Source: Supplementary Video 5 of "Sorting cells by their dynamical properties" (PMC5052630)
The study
The authors combine simulations and experiments to follow single human red blood cells through deterministic lateral displacement devices, which are arrays of round posts whose rows are shifted slightly sideways. They vary device height and the viscosity contrast C (viscosity inside the cell divided by that of the medium).

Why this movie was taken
It is an experimental recording, unlabelled, in plain grey-scale transmitted light. The large dark-rimmed circles are the posts (diameter 20 µm, centre-to-centre spacing 32 µm). Blood came from healthy volunteers; the paper's flow diagrams run left to right. The file carries no specific caption. The supplement groups its videos under C = 5, then C = 1, so file order suggests C = 1 (dextran added to the medium), but this is not certain. The post layout fits section 2 (row shift 1.2 µm), probably of the thick, 11 µm high device. No clock or scale bar is printed; the frame interval is unknown, and many frames are repeats.

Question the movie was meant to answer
How does a red blood cell move, orient and change shape as it passes the posts, and what path does it take between the rows?

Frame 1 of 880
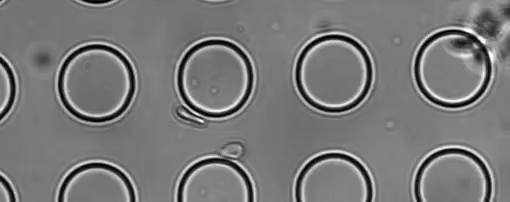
Human red blood cells are being carried through a sorting array of round posts. Each cell is a soft bag of haemoglobin solution with no nucleus, enclosed by a lipid bilayer on a spectrin network. Its surplus membrane lets it bend and shear at nearly constant area and volume. At rest it is a disc about 8 µm across and 2–3 µm thick, so its effective size depends on which dimension it presents to a post. A cell that seems small slips between rows with the stream (zigzag), while one that seems large is bumped along the tilted post line. Here each post sits about 1.2 µm further sideways than the last. Viscosity contrast matters because, in shear flow generally, a relatively viscous interior favours tumbling, whereas a matched or thicker medium favours membrane circulation around the cell.

At this moment one cell lies against the upstream flank of a post, if flow runs left to right. It is slender, about 9 by 3 µm, and aligned with the wall, probably a disc seen edge-on, which an 11 µm channel would allow. A second, paler cell at the facing post across the gap is shorter, broader and tapered toward the post, so it is either tilted or deformed. One still frame cannot separate orientation from deformation, or show whether either cell is moving or stuck.

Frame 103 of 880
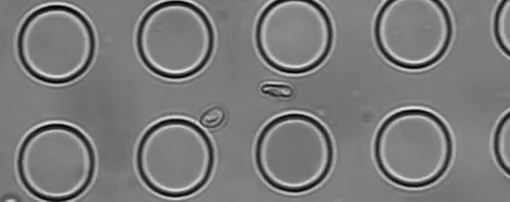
The flow carries both cells downstream past several posts, so neither is stuck; the view travels with them. The slender cell is deforming, not just turning edge-on as I had suggested. It lies stretched where posts narrow the stream, folds into a compact hook in the wider space between posts, looks crumpled approaching the next gap, then straightens to about 8 µm. Speeding up into each gap probably extends it, and slowing beyond compresses it, so its surplus membrane buckles.

The paler cell keeps a smooth oval outline, tilted between posts and nearly flat over a post crown. Membrane circulation could hold it that way, but no surface marker shows it.

Their paths differ too. The paler cell skims the lower posts, as in bumping, while the slender cell leaves the upper posts for mid-gap and overtakes it, probably because fluid moves faster away from walls. Sharing one medium, the two must differ in position, orientation or cell properties.

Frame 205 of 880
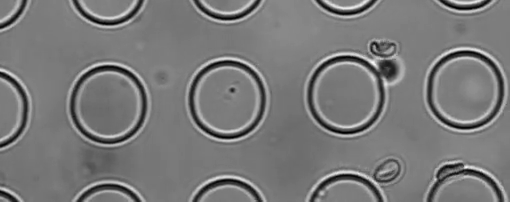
The tracked cell turns over as the stream carries it toward the lower posts. For about five posts it keeps one bent, club-like form, slimmer in each gap and stubbier beyond it, with the same thin end trailing. Then, near the lower posts, that end swings up and over: the cell stands across the flow between posts, slims into a smooth spindle and lies down along the next crown with the old rear end leading. That is a half-turn, in the sense expected where fluid moves faster away from the lower wall, so tumbling contributes as well as stretching and buckling. It later folds again into a two-lobed cup just past a crown, as now.

Over roughly nine posts its centre moves from mid-gap to about 4–5 µm closer to the lower row, leaving it only about 2.5 µm from the crowns. That gradual drift, about 0.5 µm per post, suggests it follows the fluid, as zigzagging cells do, but it has not yet crossed the row.

The slower oval cell has fallen behind. In the neighbouring lane, a similar smooth, tilted oval sits just past one crown and a darker, flattened cell lies against the next, so both forms recur under shared flow, favouring wall distance or individual cell properties as the cause.

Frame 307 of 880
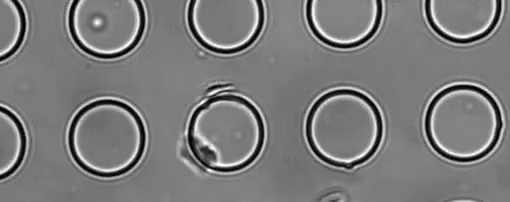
The tracked cell has come to ride the lower posts and now seems to be carried along their tilted line, as in bumping. In the last five or so posts its midline stays only about 2–2.5 µm above each crown, although each post steps sideways toward it. This weakens my zigzag reading. The usual rule for rigid spheres puts this array's critical diameter near 3.5 µm, so a cell about 3 µm thick lying along the wall is close to the threshold and could still cross.

It also slows from roughly 1.5 to 0.9 posts per 17 frames, probably because fluid near walls moves slowly. In the neighbouring lane, the oval cell overtakes the flattened wall-hugging one and later appears to pull ahead of the tracked cell, supporting wall distance as the cause.

The cell lies straight over the latest three crowns but does not behave alike behind them. Behind two recent posts it doubles up into a compact cup, and on unfolding its former rear arm leads, so it has half-turned by folding. Behind the post between those two it stays a gently bent rod and keeps the same end in front. Similar flow can therefore either fold the cell or leave it extended, perhaps depending on how it lies as it leaves the crown.

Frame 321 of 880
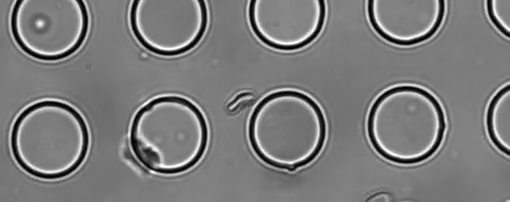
The tracked cell buckles again as the stream slows behind a post, but only mildly this time. It passes straight over one crown, kinks into a chevron just beyond it, and is hook-like between posts. Its forward speed drops roughly threefold from crown to mid-space. The front slowing before the rear would compress the cell lengthwise, and its thin spectrin-backed membrane bends more easily than it changes area.

Now about 8 µm long, it unfolds into a shallow S, leading end tilted up the next post's upstream flank. The same end leads from crown to flank, so this bend reverses without the half-turn that accompanied its deeper folds. The straightening probably marks renewed stretching as flow turns toward the gap.

Its centre dips about 2–3 µm below crown level between posts, yet it approaches the same side of the next post. That favours bumping, though it has not cleared this crown. The neighbouring-lane cell gains about 6 µm on it, again consistent with slower travel near walls.

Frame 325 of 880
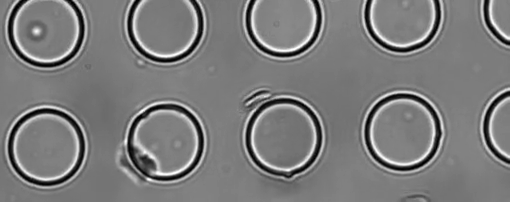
The tracked cell is coming out of its buckle as flow turns up around the post and narrows toward the gap. Its shallow S smooths within one or two distinct images into an almost straight bar, while end-to-end length stays near 8–9 µm. That suggests bends relaxing rather than the membrane skeleton being strongly stretched; drag along the cell is probably now pulling instead of compressing.

The cell also turns roughly 10° toward the main flow as it rounds the upstream shoulder, leading end first. Such a small turn fits alignment with curving streamlines and gives no evidence of tumbling.

Its centre rises about 3 µm relative to the post, and its leading end now lies slightly above crown level. Passing on the same side looks increasingly likely, strengthening the bumping reading, though the body has yet to clear the crown. It advances about 5–6 µm, while the partly visible neighbouring-lane cell covers roughly twice that. Their different positions relative to the posts make this short comparison weak evidence for wall slowing.

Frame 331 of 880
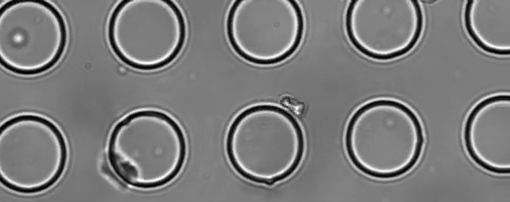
The tracked cell clears the crown on the same side of the post, so bumping is now confirmed for this post, though not for the whole row. Its midline stays about 2 µm from the wall from the upstream shoulder, over the crown and down the far side. That is slightly more than half the estimated critical diameter, which fits displacement, but the margin is within measurement error.

The cell buckles again almost as soon as it passes the narrowest point. It lies nearly straight and 8 µm long over the crown, then becomes dumbbell-like, its leading end thicker, and finally a crumpled two-lobed body about 7 µm long and visibly broader. The leading end thickening early supports the idea that the front slows first and the rear pushes into it; the thin membrane probably folds to accommodate the compression. The cell also tilts downward as it follows the post's curve, so this rotation again needs no tumbling.

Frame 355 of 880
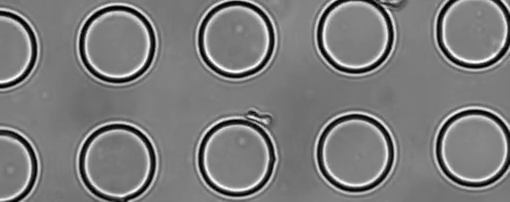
The tracked cell completes almost a full stretch–buckle cycle and bumps past a second consecutive post, strengthening the case that it follows the tilted row. Its midline again stays about 2 µm from the wall over the crown. The cell travels 30 µm in all, but its speed varies roughly threefold: slowest between posts, where it is folded and compact, and fastest past the crown, where it has just been a straight 7–8 µm rod. It now turns dumbbell-shaped again in the same place, so the buckling is tied to the local flow pattern.

I need to revise my reading that its rotation needs no tumbling. Between posts the folded cell stands nearly across the flow, its former front dropping toward the row while its former rear stays uppermost, curled into a hook. The hook then uncurls and leans downstream, so the old rear end leads as the cell re-extends. The cell has made a half-turn while folded, in the sense expected from wall shear, where fluid farther from the post moves faster. It then smooths and lies flat before the crown, presenting its thin side to the post.

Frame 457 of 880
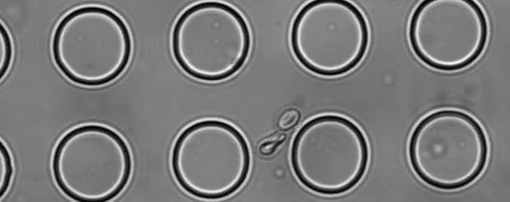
The tracked cell bumps past two more posts, making four in a row, but loses more ground in the slow fluid between them. Its centre dips about 5, 7 and then 7.5 µm below the next crown between posts, against 2–3 µm earlier. Its average speed falls to about 0.4 posts per 17 frames. It may be sinking toward the streamline that leads under the post, so crossing is still possible.

The cell also turns over behind each post. Behind the first, the former rear arm uncurls and takes the lead. Behind the next two, a bulge on the cell's outer side grows into the new front, while the old front drops against the row and becomes the rear. Outer fluid moves faster, so wall shear probably drives both versions.

A paler oval cell, also bumping, comes from about two posts behind and now leads it by a few micrometres. It moves roughly twice as fast, although its centre is only about 0.5 µm farther out over crowns. I would therefore refine my wall-distance explanation: how deeply a cell dips between posts probably matters more. Its smooth outline under similar flow suggests differences in orientation or cell stiffness. The cells now nearly touch, so each may disturb the other's flow.

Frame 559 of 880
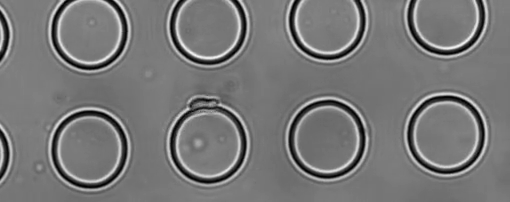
The tracked cell keeps bumping, now past six posts in a row, and has settled into a repeating orbit. At matching positions before the two posts its centre lies about 7.5 µm, then 6 µm, below the crown each time. This weakens my suggestion that it was sinking toward a crossing.

That deep orbit is slow: the cell averages about 0.25 posts per 17 frames, creeping behind each post and speeding over the crown. The oval cell, dipping only about 2 µm, covers nearly 0.9 and leaves without sticking, supporting dip depth as the cause. It stays smooth even just past a crown, consistent with weaker strain on its path or different cell properties.

The tracked cell again changes ends as it folds. Just past one crown its outer side humps up and grows forward over the old front, which stays against the post. The hump becomes the tapered new front, and the old front and rear merge into a wedge-shaped rear. This turn-over has the sense expected from wall shear. Only afterwards, in the slow fluid, does the new front swing up toward the next gap, the opposite way, as curving streamlines would turn it. It now lies flat over the crown, about 8 µm long.

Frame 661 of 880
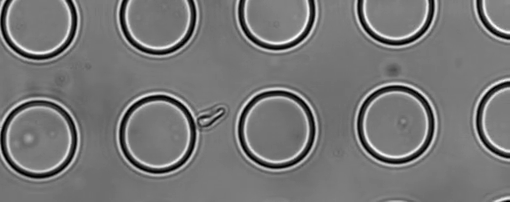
The tracked cell keeps repeating its slow bumping orbit now that no neighbour is near it, so the oval cell's passing is not what slows it. It clears another crown on the same side, still averaging about 0.25 posts per 17 frames. Over comparable intervals it covers about 11–14 µm past a crown but only 3–5 µm behind the post, dipping again to about 7 µm below the next crown.

Just past each crown it crumples into three lobes, then re-forms the same club shape as behind the previous post. The flow cycle therefore seems to drive reversible bending of the membrane, with no lasting change visible. The bulge starts in the trailing half here, so my front-thickens-first account does not fit every passage.

The three lobes show how the ends change over. The outer one, raised from the trailing half, advances and stretches into the slender new front; the wall-side lobe is the old front, and it merges with the old rear into the blunt trailing end. The cell thus turns over once per post by folding, in the sense of wall shear. The new front then swings upward the other way before the cell aligns with the next shoulder.

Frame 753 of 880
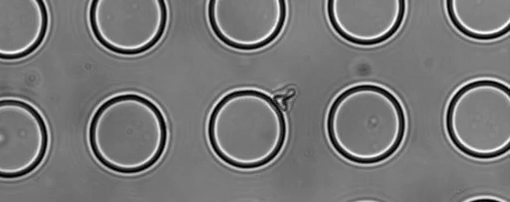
The tracked cell bumps past another post, and its slowest stretch proves to be the upstream flank, where it barely advances while pressed close to the wall. Flow splits here around the post, leaving a near-stagnant region. The cell gains only about 1.5–3 µm per 15 frames there, against 8–10 µm around the crown. One cycle now takes about 100 frames rather than about 70; with a dip still near 7–8 µm, drag from running close to the wall probably adds delay, although repeated frames make timing approximate.

The cell keeps its blunt end trailing throughout this slow stage. It steepens from about 30° to 60°, then turns back with the wall, so it does not tumble on this flank.

The turn-over begins at the crown. The cell is first waisted, as an edge-on biconcave disc would be, but within a few frames its trailing half bulges on the outer side and the waist sharpens into a notch. Buckling therefore starts at the narrowest point. Just beyond, the bulge rises into the outer of three lobes and moves ahead of the old front, which stays against the wall. The leading end is changing over again.

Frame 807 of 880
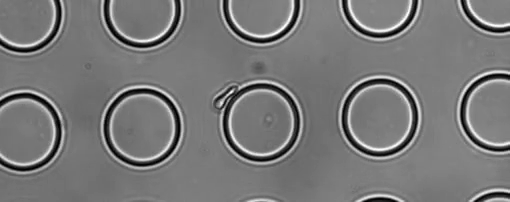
The tracked cell unfolds and recovers a shape close to that of a resting red cell as it creeps through the slow flow behind the post. The outer lobe, now pointing downstream, becomes its slender front; the wall-side lobe, which led over the crown, merges with the old rear into a blunt trailing end. This completes another change of ends. The rear then slims, leaving a dumbbell about 8 µm long and 3 µm thick. That is how a biconcave disc looks edge-on. Weaker stress here probably lets the spectrin-backed membrane restore its curvature.

Once unfolded, the same end leads throughout, steepening from about 30° to 55° and then turning back along the next post's flank, so the turn-over is confined to the folding stage. The bulk fades from the rear, which suggests that folding largely created it, so it is a poor marker from cycle to cycle.

The cell dips about 6 µm below crown level, then climbs to about 3 µm below, 2 µm from the wall. Another bump looks likely, but it has not cleared this crown.

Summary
A red cell's fluid interior and thin, spectrin-backed membrane let it bend easily at nearly constant area and volume. Flow between the posts repeatedly accelerates, slows and turns, so the cell is alternately extended and compressed. At frame 1 a slender cell lay beside a post and a paler oval cell faced it. By frame 205 the slender cell had drifted from mid-gap toward the lower posts, turning over once on the way, and by frame 307 it rode them, its midline about 2 µm above the crown. It cleared a crown on the same side at frame 331, and by frame 753 had bumped past about eight posts without crossing.

It was usually straight over crowns, folded just beyond and re-formed behind the post, although before frame 325 some posts bent it only slightly. From frames 355 to 559 it dipped deeper between posts and slowed to about 0.25 posts per 17 frames, while a smooth oval cell overtook it. At frame 807 it had recovered a dumbbell profile; by about frame 827 it had cleared one more crown, then folded and changed ends again before the movie ended.

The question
The movie answers much of this. The path is clearest: the tracked cell first drifts across its lane, then follows the tilted post line in bumping mode (frames 307, 331, 559, 753). Its shape cycle is also clear: crumpled past a crown (331), smooth on the upstream flank (807). Orientation can be followed too. The cell lies along the wall at crowns and turns with curving streamlines in the slow fluid, but from about frame 331 each fold exchanges its ends: an outer lobe or the old rear moves over the top and leads, while the old front stays near the wall and trails. The cell therefore turns over about once per post, in the sense of wall shear, by folding and not as a rigid disc. Membrane circulation cannot be seen without a surface marker. The viscosity contrast is unconfirmed, and the paper's other recording uses a steeper array (row shift about 2 µm if scaled to the same post spacing), so the effect of C remains untested.

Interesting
1. Smooth and buckling cells share one medium. Differences in cell age, stiffness, orientation or path could explain this. I am confident of the difference, not its cause. Density-fractionated or chemically stiffened cells, compared on matched paths, would test it.

2. The cell turns over by folding, yet shows no visible lasting damage and regains a profile like an edge-on biconcave disc. Red cells in a different post array also tumbled and bent at low stress and generally recovered their disc shape between rows (PMC8303182). I am confident that the ends change over; that wall shear drives it and spectrin restores the curvature is probable. A bead on the membrane would show which membrane becomes the new front, and weakening spectrin would test recovery.

3. Bumping cells travel at very different speeds, and the slowest dips deepest between posts. Its deep orbit, about 6–8 µm below the crown, may be a semi-stable state set by deformation near the wall. The link with speed is fairly secure, though repeated frames blur timing; the mechanism is a guess. Tracking many cells beside tracer beads would separate fluid speed from cell-specific lag.

